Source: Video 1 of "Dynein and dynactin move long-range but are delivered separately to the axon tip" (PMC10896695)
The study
The authors turn human stem cells into excitatory cortical neurons (iNeurons) with doxycycline-inducible NGN2, grow them in microfluidic devices that separate axons from cell bodies and dendrites, and image tagged dynein, its cofactor dynactin and the regulators LIS1 and NDEL1 in living cells.

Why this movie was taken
It is an early test of imaging dynein with sparse labelling. The neurons come from human embryonic stem cells with a HaloTag on both endogenous copies of the dynein heavy chain (Halo-DYNC1H1), 21–23 days after induction. The axonal compartment was treated with 1 nM Janelia Fluor HaloTag dye, to label only a subset of molecules (JFX 650 in the caption; the main text says JFX 554). No motor inhibitor is mentioned. Single panel, one channel; the orange-yellow signal is HaloTag dye, brighter where there is more signal. Imaged at 30 frames per second, playback 60; 307 frames, about 10 s if every camera frame is kept. Scale bar 20 µm. No printed clock.

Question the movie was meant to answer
Can individual labelled dynein spots be seen in these neurons, and how, if at all, do they move?

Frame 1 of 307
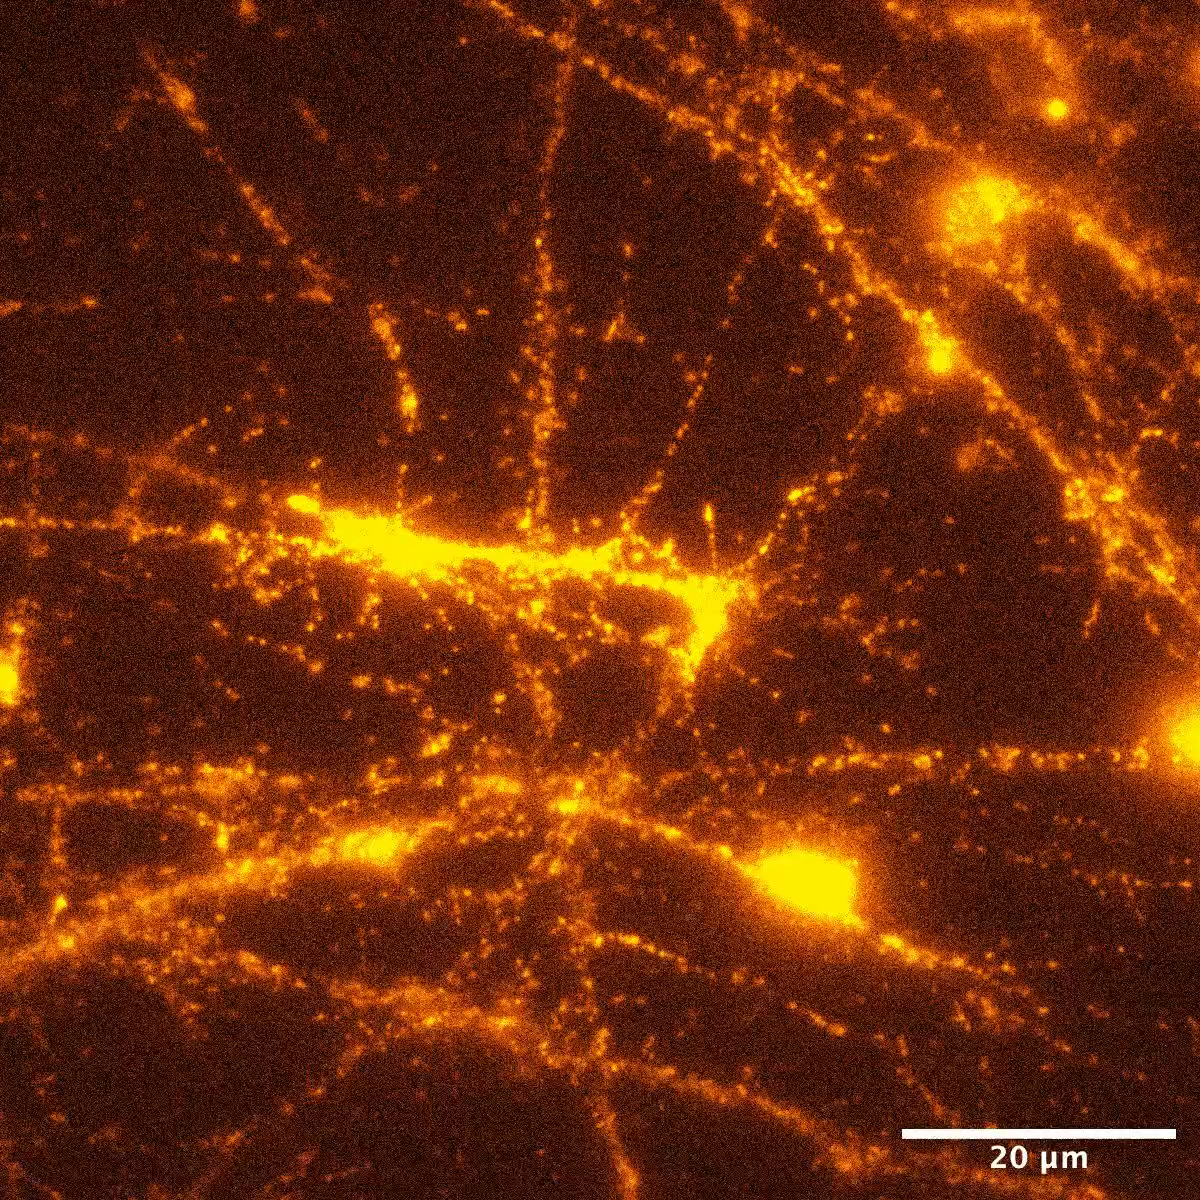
Cytoplasmic dynein is the main motor that carries cargo from the axon tip back to the cell body. Each complex is built on two heavy chains, whose motor domains walk toward microtubule minus ends. Axonal microtubules largely point their plus ends outward, so active dynein should run retrograde, generally with dynactin and an activating adaptor, while LIS1 and NDEL1 help the complex assemble. Because dynein is made mostly in the soma, it must first travel outward, either carried by kinesin or in slower transport. Axonal dynein could therefore be walking, riding as a passenger, diffusing or held still.

These human neurons carry HaloTag on both endogenous heavy-chain copies, and low dye should mark only some motors, so that single complexes or small groups can be followed.

At the start, labelled dynein is spread along a network of crossing neurites, and the thinner ones resolve into strings of separate puncta. Thick bundles, and large bodies that may be swellings or somata, hold too much signal to separate, so labelling is sparse only in places. Puncta between the obvious processes may lie in very fine neurites or be dye stuck to the glass. Brightness alone cannot tell one dynein from several on a shared cargo, and one frame cannot show which spots are moving.

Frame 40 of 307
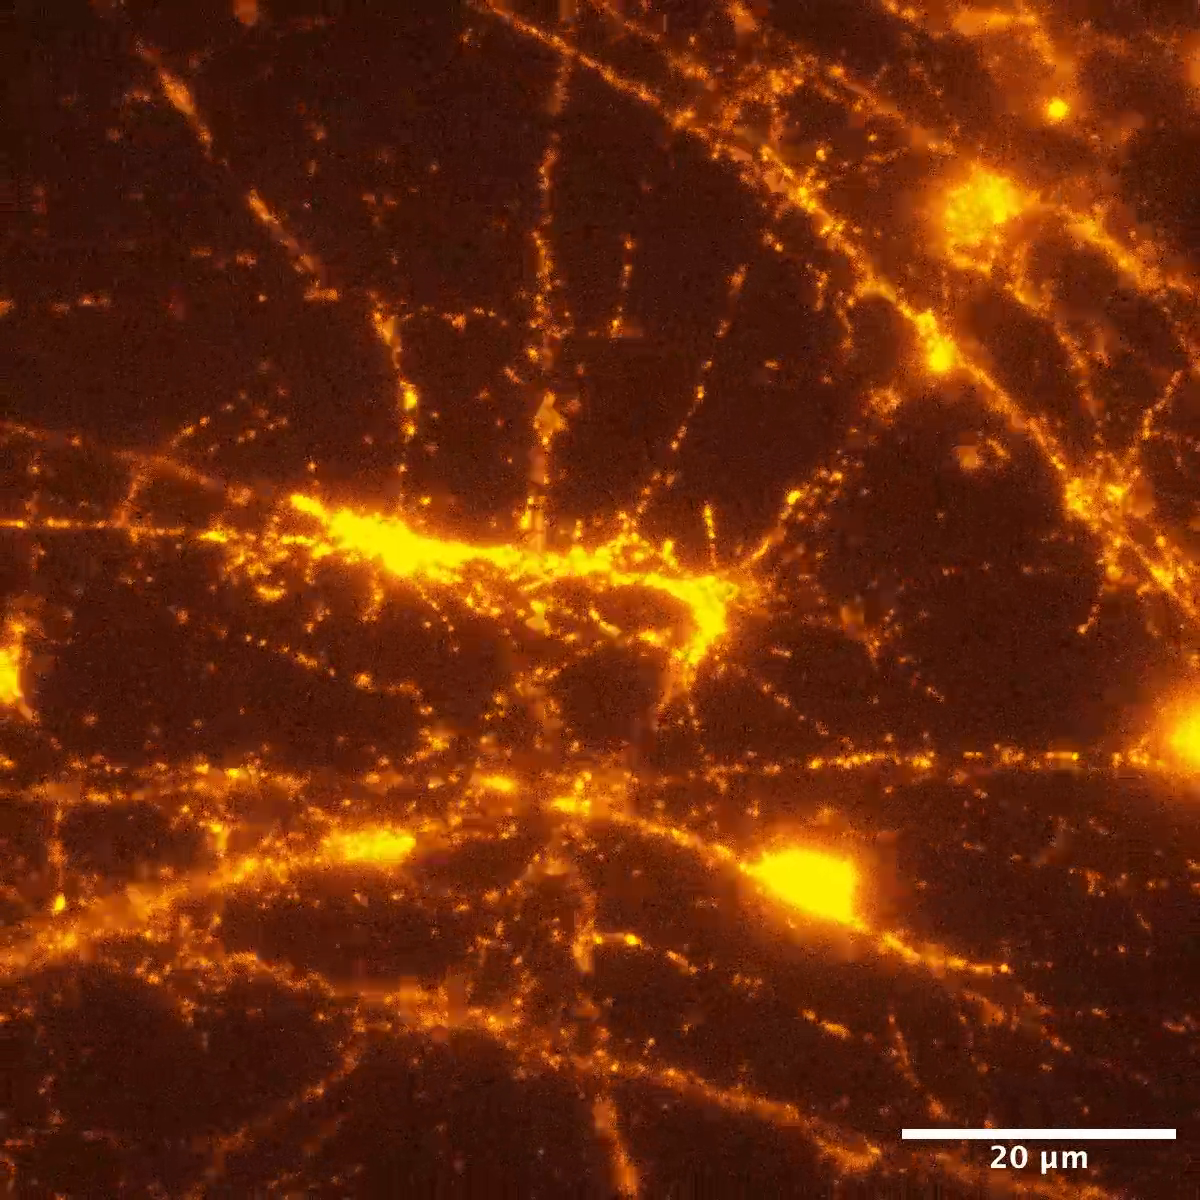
Dynein already behaves as two populations in the first 1.3 s, if every camera frame is kept. Some puncta are docked: on the beaded neurite leading to the body at the far edge, several bright beads do not move measurably, as expected if dynein is held on microtubules or on stationary cargo. Between them, dimmer puncta shift back and forth by fractions of a micrometre, which looks more like diffusion with brief captures than like transport.

A few puncta slide and then stop. The bead nearest the far-edge body moves about 0.6 µm within the first half second and then stays put, and one on the long neurite above the large bright body shifts about 1 µm before settling. Neither goes far enough to be called a motor run.

On the short neurite below the central crossing, one spot is fixed while the neighbouring cluster reshuffles within about 2 µm, so brightening there probably means labelled dyneins overlapping. The large bright body fades slightly, so some dye is probably bleaching already. Video compression smears the faintest spots, so their loss from view cannot be read as dynein detaching.

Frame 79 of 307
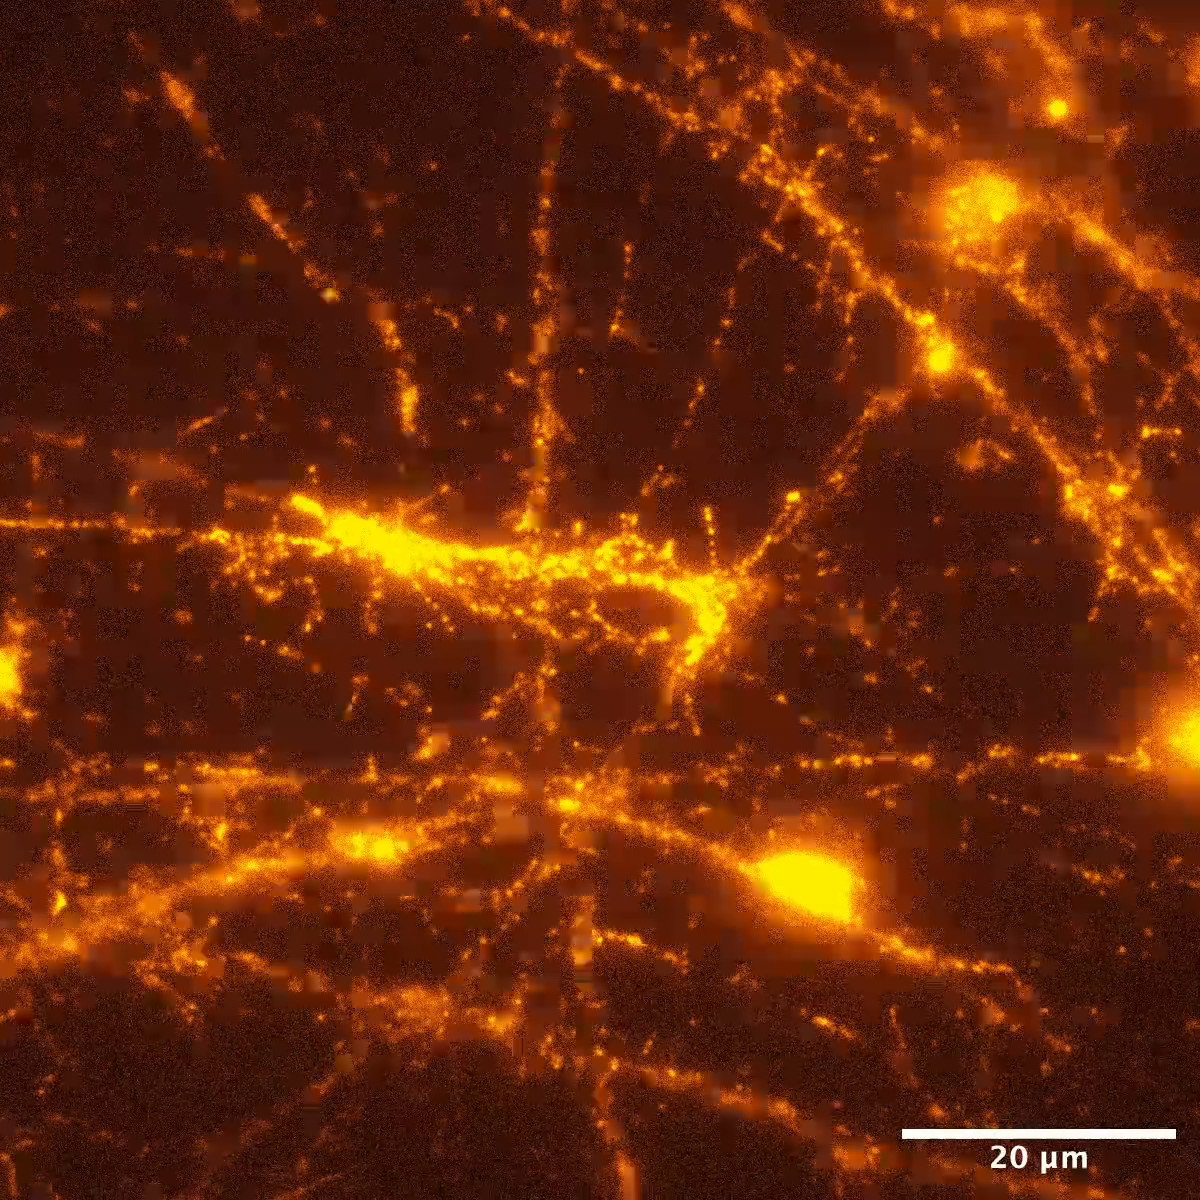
Mobile dynein can now be followed among the docked spots. On the beaded neurite leading to the far-edge body, one spot covers about 2 µm toward that body in roughly 0.7 s, advancing unevenly. That is faster than the 1.2 ± 0.7 µm/s average of single dyneins walking toward minus ends in HeLa cells [PMC10798859], so it could be a quick run, a ride on another cargo or diffusion inside a thin tube. Another spot reaches a site nearer the body and then holds still, as if captured by a microtubule or stationary cargo.

In a very fine process alongside, two faint spots about half a micrometre apart travel side by side for about 1.5 µm in a second and then slow. They may share a cargo, or the process itself may shift. Either way, these faint puncta are not dye stuck to the glass.

Other dyneins stay docked for the whole 2.6 s since the first frame, if every camera frame is kept, and a new fixed spot appears on the long neurite above the large bright body, probably a fresh docking event. Flicker in the crowded crossings still cannot be assigned, and compression smears it.

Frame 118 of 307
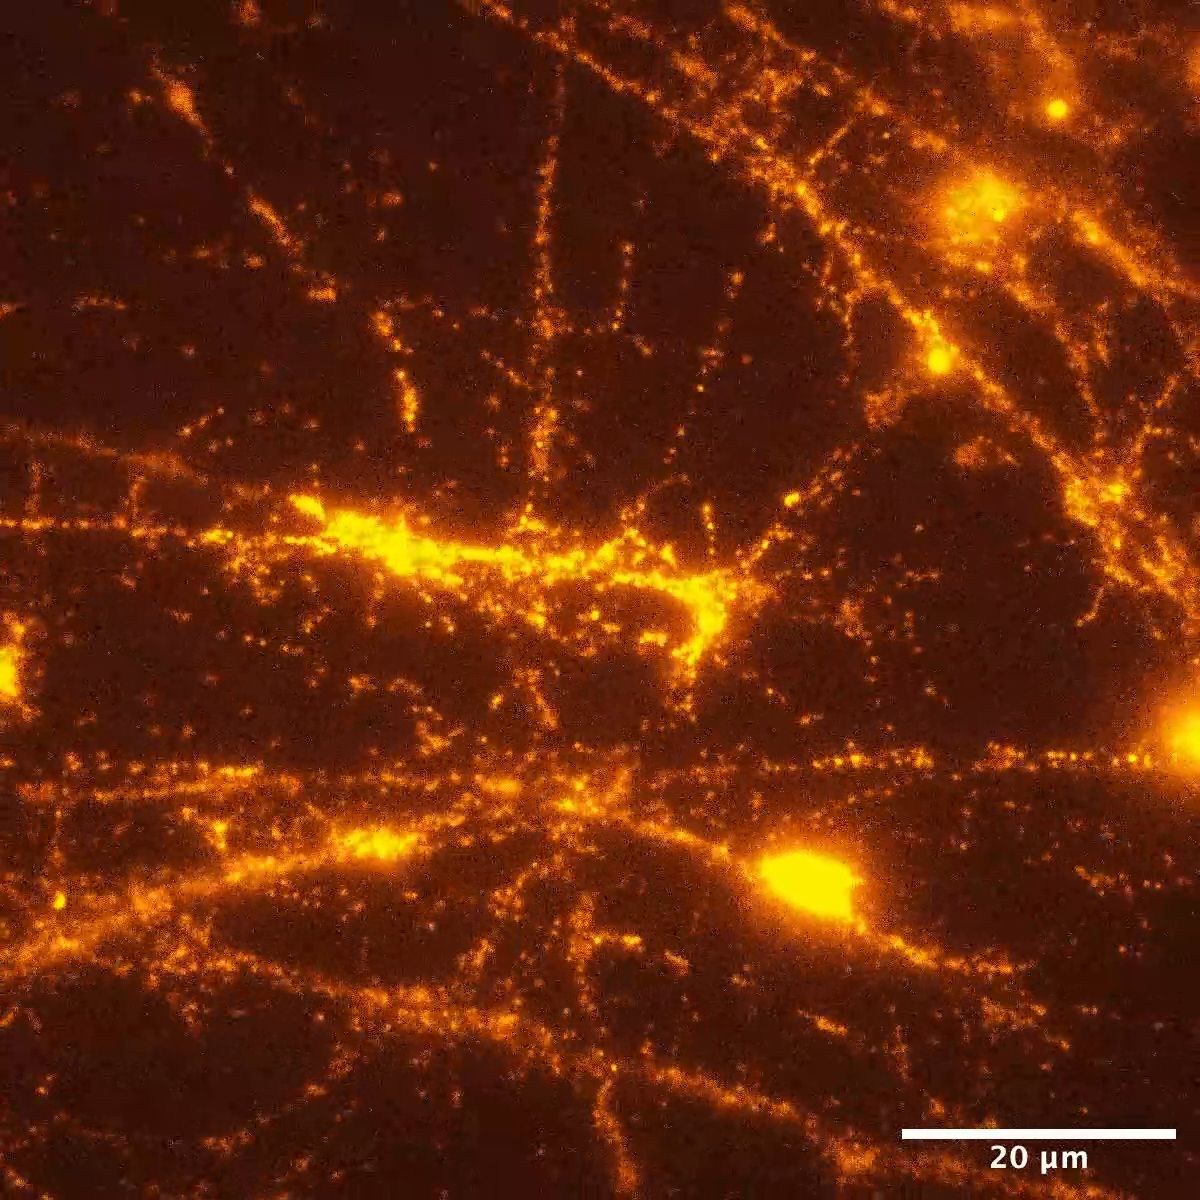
Dynein continues to exchange between docked and mobile states, now about 3.9 s after the first frame if every camera frame is kept. On the beaded neurite leading to the far-edge body, the spot that was travelling toward that body moves about another micrometre and merges with a cluster, where its identity is lost. The dynein that had stopped nearer the body holds for about a second and then vanishes abruptly. Sudden loss fits one dye bleaching, or one complex letting go; a single trace cannot tell which.

Elsewhere in the same neurite the brightest beads remain fixed to within about a tenth of a micrometre, so its overall beaded pattern survives although the dyneins between the beads keep moving. On the process rising from the end of the large bright body, the bright spot stays, while fainter dyneins between it and the body wander by a micrometre or so.

Signal is falling gradually across the field, including in the large bright body, so bleaching is probably removing labelled dynein from view; compression only makes faint spots look sharper or softer from moment to moment. Nothing marks which way each axon points, so movement toward that body cannot be called retrograde.

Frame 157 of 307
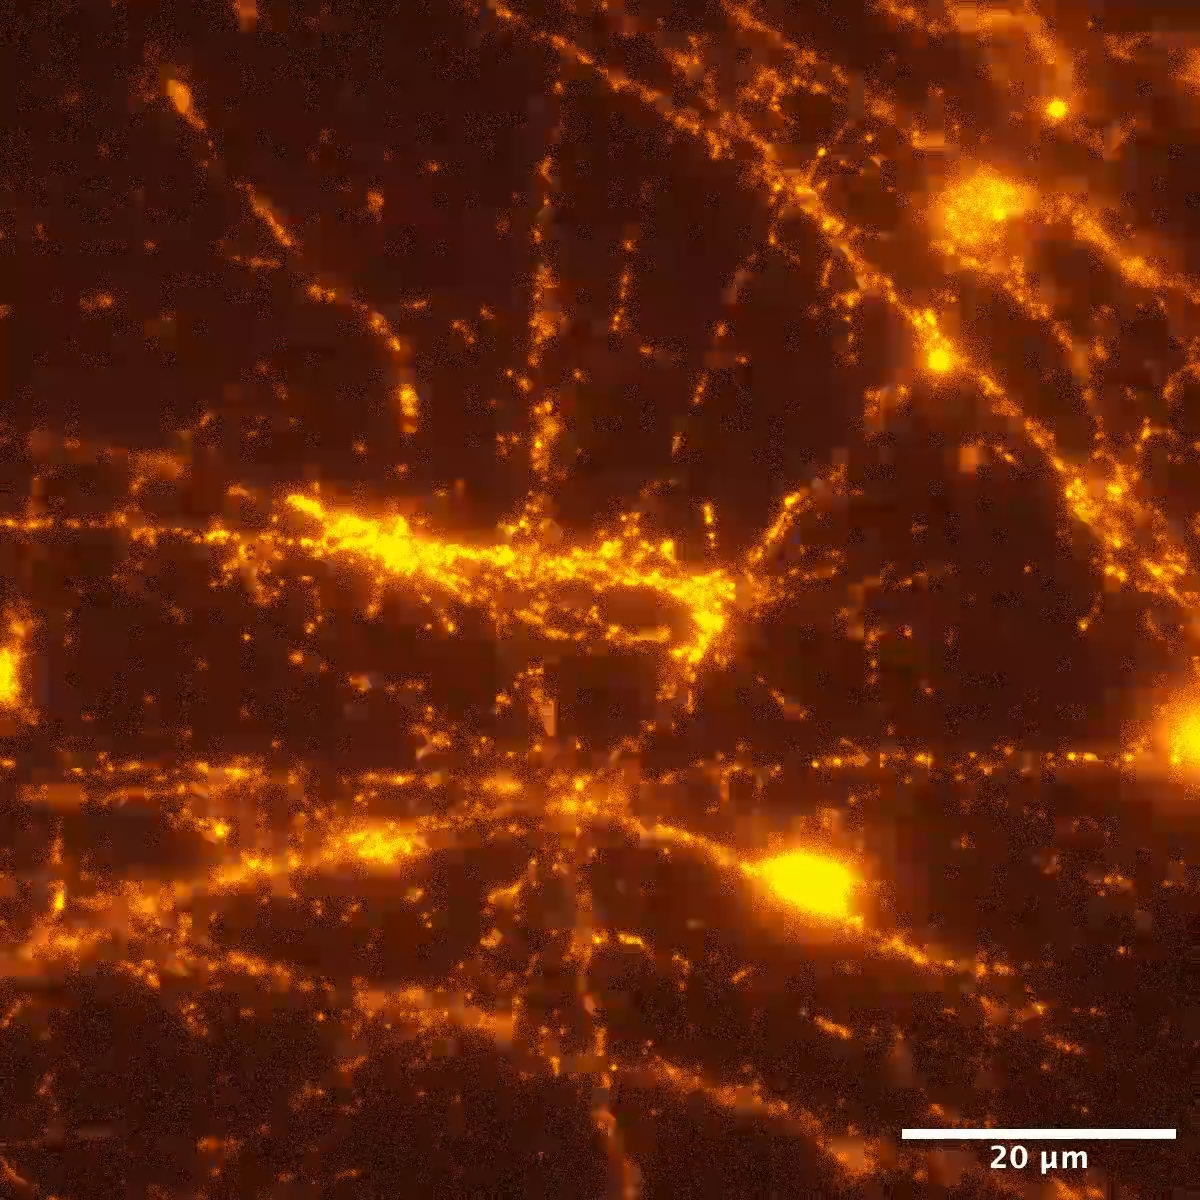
Dynein redistributes on the process rising from the end of the large bright body. Its bright spot weakens and labelled dynein fills in on the side toward the body, producing the short streak: some signal leaves the spot and travels about 2 µm toward the body in roughly a second. Because the stretch beside the body brightens by about a fifth while the field as a whole dims, dynein has probably arrived there, either released from the spot or coming out of the body. The spread is irregular, so I would not call it a motor run.

On the beaded neurite leading to the far-edge body, dynein moves the other way too: one spot in the middle begins to slip away from that body, while another joins a docked bead near it and a new bead settles about a micrometre closer to the body. Movement in both directions in one neurite argues against a single stream of retrograde walkers.

The brightest beads stay fixed, now for about 5.2 s since the first frame if every camera frame is kept. Such dynein could be autoinhibited but tethered, waiting for dynactin and an adaptor, or engaged on a cargo that is not moving; position alone cannot separate these.

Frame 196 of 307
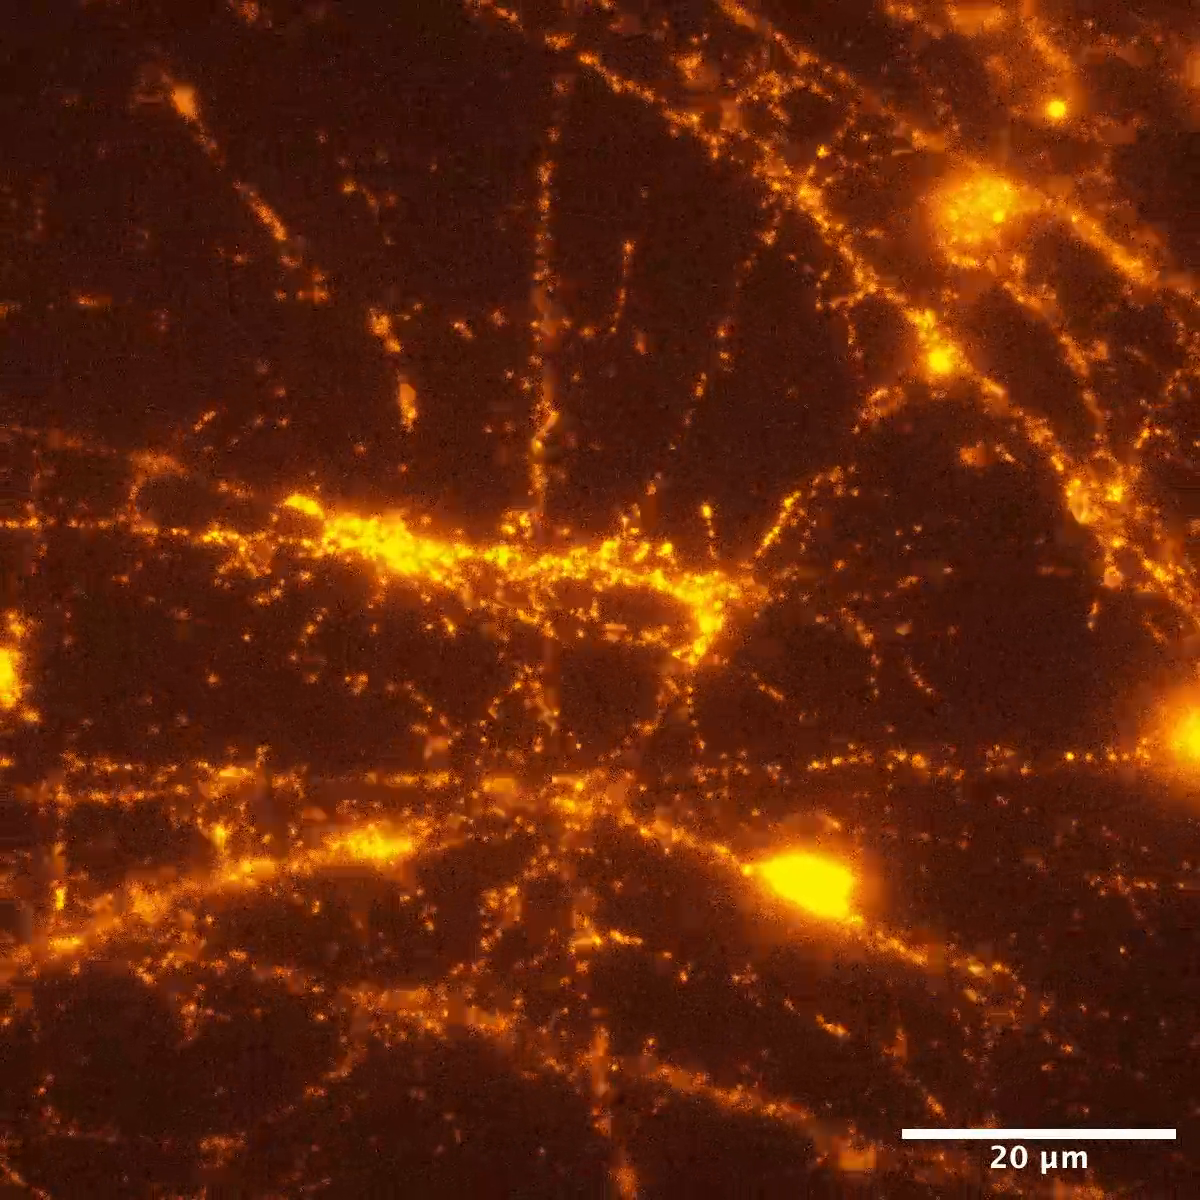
Dynein moves in short excursions that end in docking. On the beaded neurite leading to the far-edge body, the spot that had begun to leave that body goes on for about 1.3 µm, stops, stays for over half a second and is then lost. Close to the body another dynein moves about 1 µm away from it in under half a second and then slows. On the process rising from the end of the large bright body, a dim dynein crosses an otherwise empty stretch toward the small bright swelling, about 1.6 µm in half a second, and stops.

These steps are a little faster than the average of single dyneins walking in other cells, and they go both away from and toward large bodies. Diffusion along thin neurites, interrupted by capture, therefore fits at least as well as motor-driven runs.

The filled-in stretch near the large bright body stays brighter than before and resolves into closely spaced spots that keep reshuffling, so dynein has remained there. Several bright beads still have not moved, now about 6.5 s after the first frame if every camera frame is kept. Faint puncta that line up in short curved strings probably lie in very fine neurites rather than on the glass.

